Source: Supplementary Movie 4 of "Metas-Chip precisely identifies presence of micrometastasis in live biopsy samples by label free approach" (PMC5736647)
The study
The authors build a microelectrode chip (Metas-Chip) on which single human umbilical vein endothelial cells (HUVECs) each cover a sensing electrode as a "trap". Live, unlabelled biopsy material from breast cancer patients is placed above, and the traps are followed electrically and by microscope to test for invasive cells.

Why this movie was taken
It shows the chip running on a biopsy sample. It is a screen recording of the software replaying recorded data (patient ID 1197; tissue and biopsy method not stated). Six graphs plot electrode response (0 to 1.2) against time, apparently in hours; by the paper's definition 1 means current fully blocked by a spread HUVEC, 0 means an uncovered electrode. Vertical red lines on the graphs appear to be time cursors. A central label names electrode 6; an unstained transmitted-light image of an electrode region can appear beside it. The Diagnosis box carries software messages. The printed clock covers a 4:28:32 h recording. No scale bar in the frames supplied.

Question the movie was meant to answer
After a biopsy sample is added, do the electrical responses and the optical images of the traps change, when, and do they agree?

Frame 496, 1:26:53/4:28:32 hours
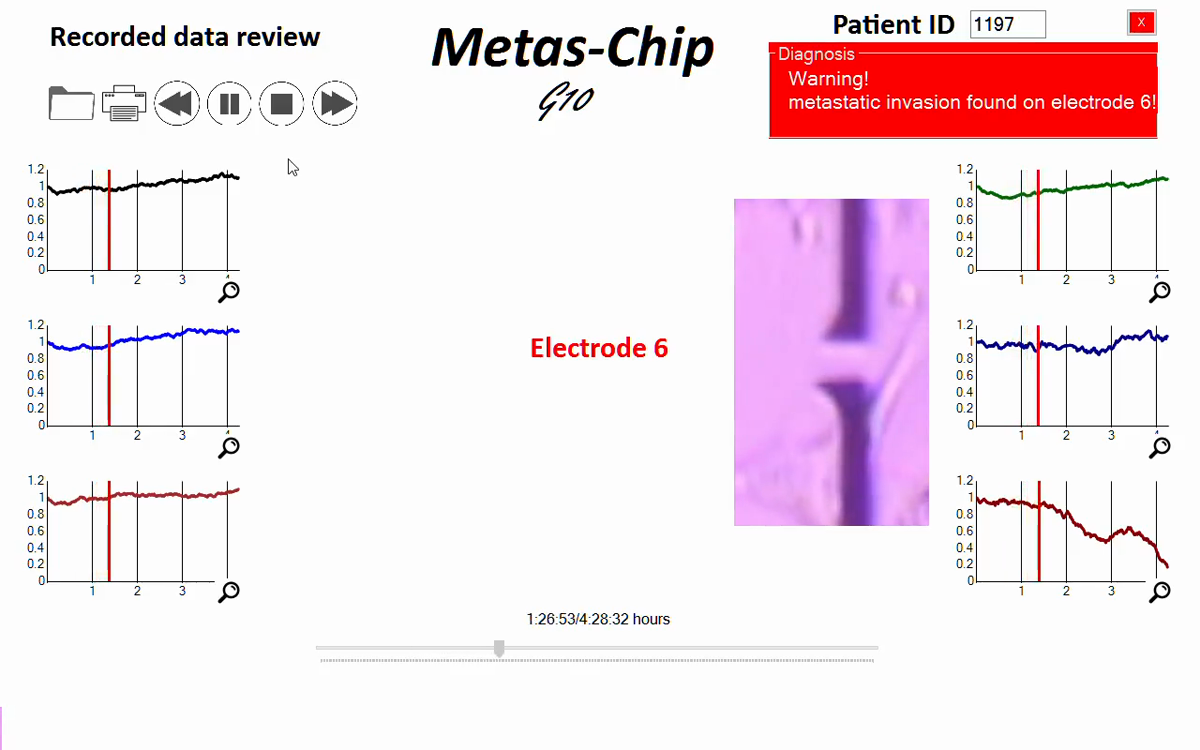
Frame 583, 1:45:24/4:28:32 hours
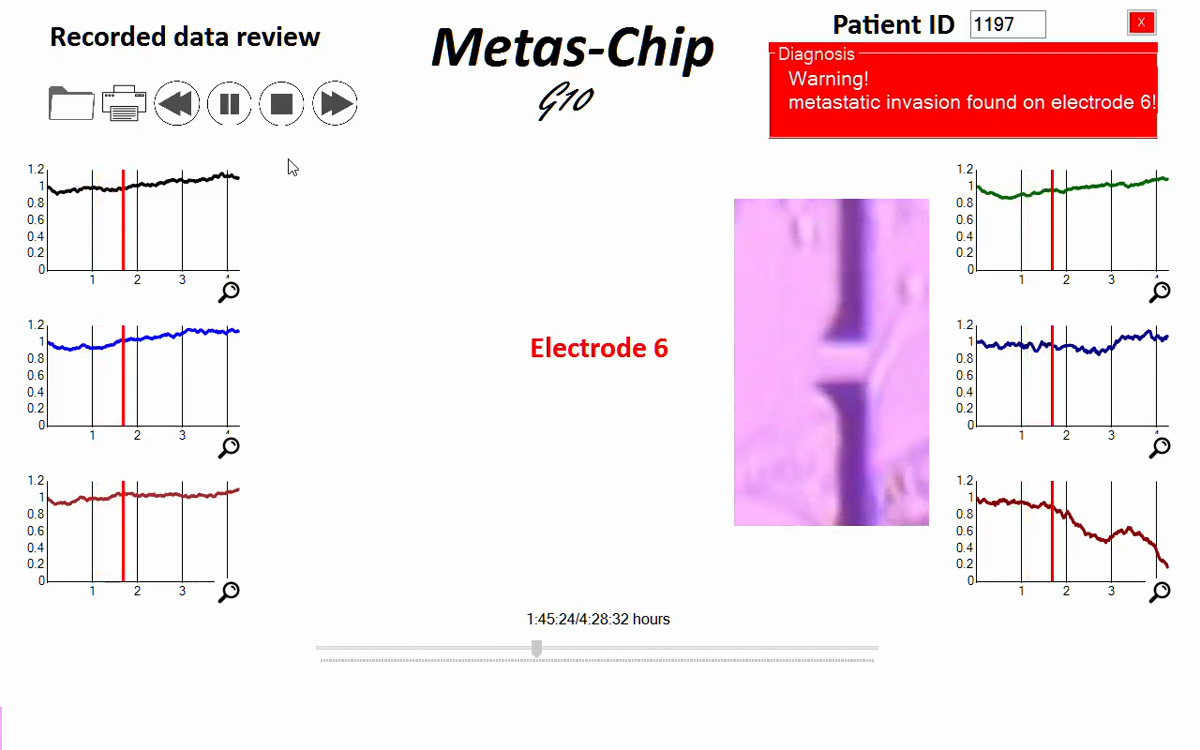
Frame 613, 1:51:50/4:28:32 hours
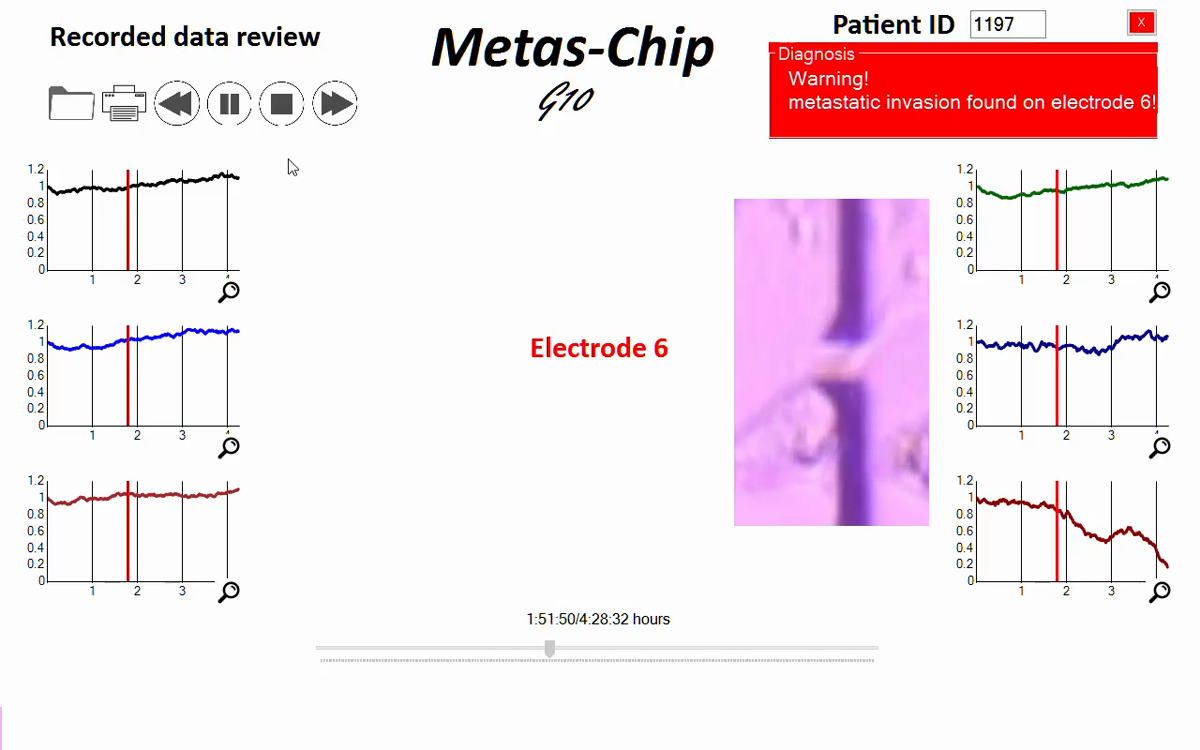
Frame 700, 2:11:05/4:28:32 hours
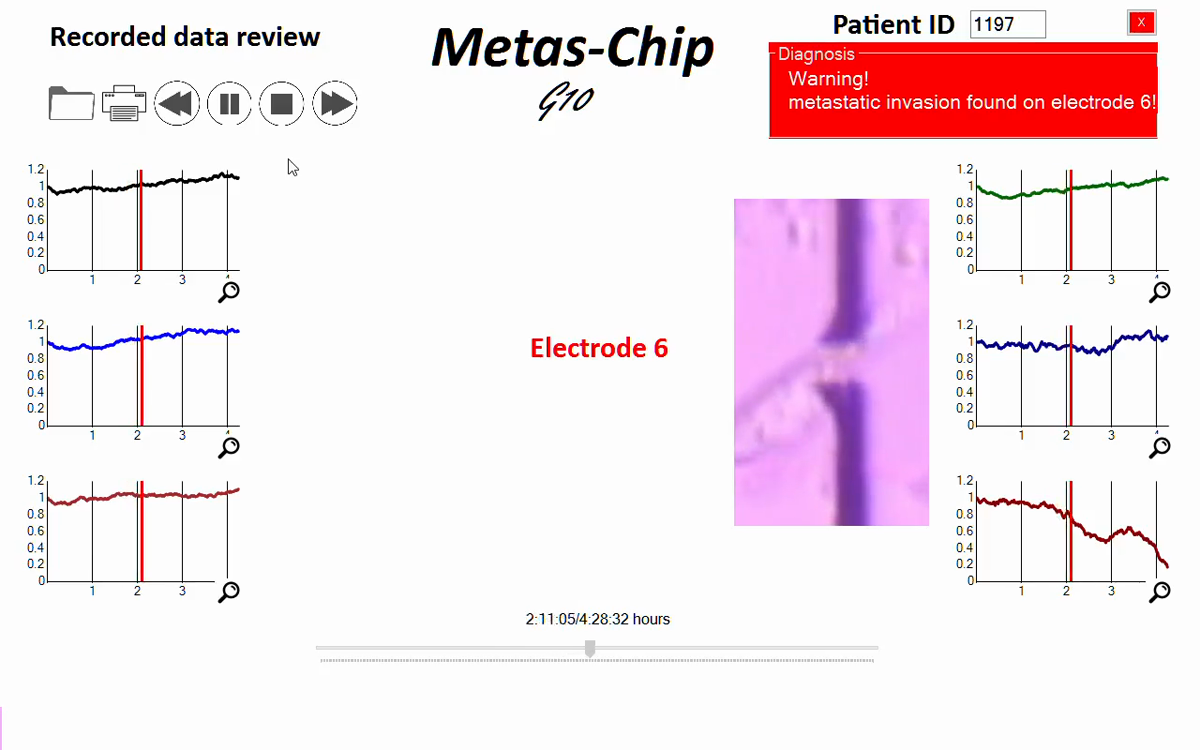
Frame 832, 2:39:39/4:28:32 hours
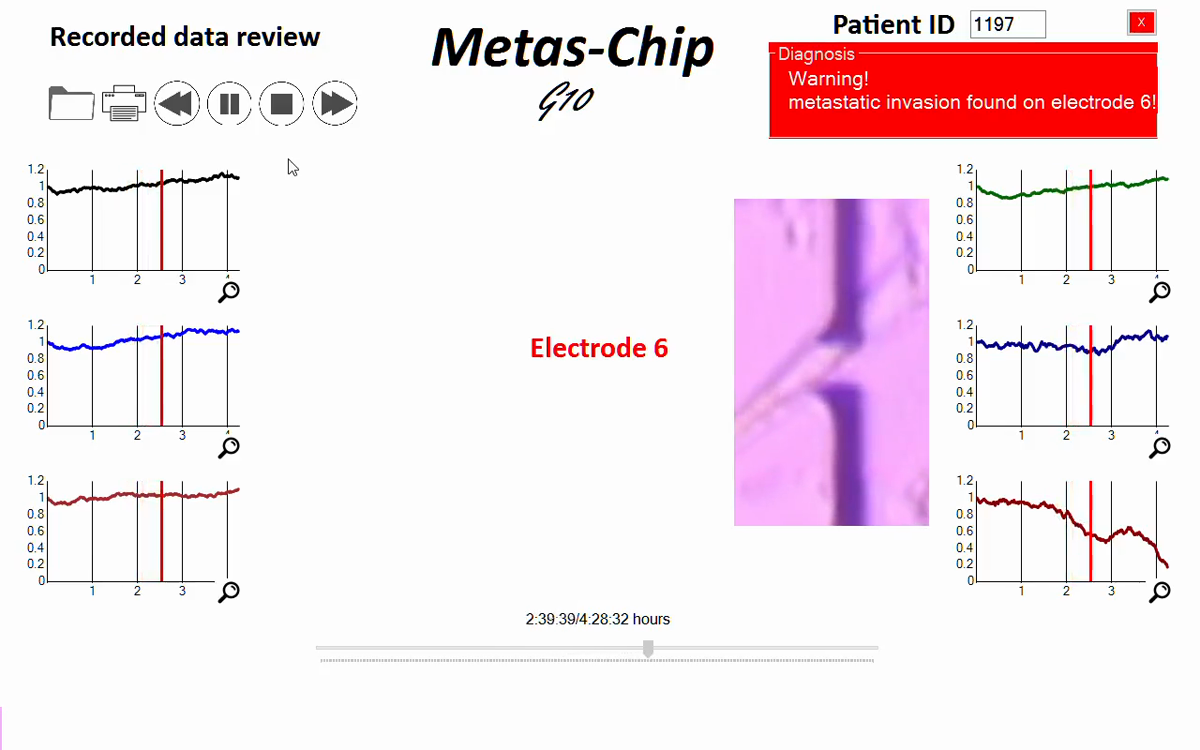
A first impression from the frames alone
The trap seems to fail by a cell walking from one electrode arm to the other, not by collapse in place. Seen in frames: a cell flanking the lower arm advances to the gap (to frame 583), spans it (613-709), becomes a slanted cord to the upper tip (746-858), folds along the upper arm (970-1048), then stands off it as a strand (1231-1306). The failing trace falls, partly recovers and falls again over the same sequence. Inference: one cell makes the whole crossing and is the trap HUVEC. If so, an invasion call can come from endothelial displacement with no visible invader entering the gap. Opaque metal and lack of labels leave an elongated invader possible.

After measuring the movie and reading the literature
Trap cell crosses the electrode gap and leaves
In one recording, the blood-vessel cell covering one sensor moves bodily from the lower to the upper electrode arm and then off it, with a small round cell at its leading tip, and the paper's own Supplementary Figure 3 already shows and sketches this event.

What could not be tested comes first. Nothing here labels the cells, so the identity of the crossing cell and the cause of its movement are inferred. None of the five other movies opened shows electrodes, so repetition and absence in controls could not be checked. Everything below rests on one crossing at one electrode.

The first reader said the trap on electrode 6 fails because a cell walks from the lower electrode arm to the upper one. The pixels support this. After removal of a slow stage drift, the cell's upper edge moved from well below the gap, through it and above it between frames 460 and 799. The cell keeps one continuous outline, narrows to a cord, leaves a thin rear thread, and ends as a strand leaning off the upper arm. Over the same span the trace falls from about 0.9 to 0.47, recovers to 0.64 and falls to 0.23, against early scatter of 0.017.

The finer match between picture and trace did not hold up. Coverage passing from arm to arm could explain the dip and rebound, and the authors' schematic suggests it. But my texture score beside the upper arm stayed near 1.0 both at the minimum and at the end, and drifted with focus and light. The same pictures also carry times in the figure roughly half an hour later than on the movie clock, judged by eye from four panels.

The crossing cell is very probably the trap endothelial cell: it lies on the lower arm from the start, and the authors label it so. The suggestion that an invasion call arose with no visible invader misses something. A small round body arrives early, reaches the tip of the cell's right-hand strand by about frames 223-250, and is at or near the leading tip as the cell advances. It never enters the gap, but it is there more than an hour before the steep fall. Whether it pulls, attracts or merely touches the cell is unknown.

The source paper already reports the event. Supplementary Figure 3e-h (ID 37) shows the same pictures and trace, rebound included, and draws the endothelial cell moving in one piece from the lower to the upper arm and off, with the round 'metastatic cell' at its tip. Figures 2 and 3 draw similar displacement. Displacement is what the authors plot, under the word 'retraction'. The MCF-7 negative, where traps stay in place, speaks against frequent unprovoked departure, though I found no count on cell-free chips. The finding is real, already in the source paper, and of low interest.

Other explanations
1) The crossing cell is an elongated biopsy cell: about 0.1. FOR: no label. AGAINST: it lies on the lower arm from frame 136 while response is near 1, and the authors label it HUVEC. 2) Collapse or blebbing in place, as in Movie 7: about 0.03. AGAINST: the outline moves above the gap and no sustained blebbing is seen. 3) Drift or zoom artefact: under 0.02. AGAINST: the motion survives registration and is upward while the stage drift is downward. 4) The round body is a leukocyte or debris touching by chance: not excluded, about 0.4; WBCs, lipids and debris also detach. 5) Image clock and trace are offset: the same pictures carry Supplementary Fig. 3 labels about 0.4-0.7 h later than the movie clock. Figure 1 h resembles frame 196 (about 0.36 h), 2:45 resembles 700-709 (about 2.2 h), 3:20 resembles 820-859 (2.6-2.8 h), 4:20 resembles 1162-1174 (about 3.9 h). 4 panels, by eye only; the 1:30 panel has no unique match.

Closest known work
Nearest: PMC5736647 (opened, the source): same event, same trace, same two-arm displacement; it calls it retraction caused by a metastatic cell. What is left as new: nothing about the event; only the rough label-to-clock mismatch and the untested cause. PMC7309086 (opened by keyword): HUVEC-covered electrodes show impedance fluctuations from cell micromotion; no biopsy and no crossing. Not opened, abstracts in search only: PMC6627833 (melanoma disrupting an endothelial monolayer, ECIS), PMC10294930 (melanoma and HUVEC, transwell impedance), PMC9138674 (keratinocytes moving onto electrodes).

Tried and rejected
Stage drift and repeated frames as causes: rejected. Gap texture as a correlate of the trace: did not track it. Flank score as a coverage measure: failed late in the movie, staying near 1.0 beside the upper arm while the trace fell to 0.23. Fig. 3 electrode A or B as this recording: rejected because traces and sides differ. A trace value after about 4.37 h of clock time was discarded because the cursor covers the line (a check against). Three literature searches found no other single-endothelial-trap displacement report.

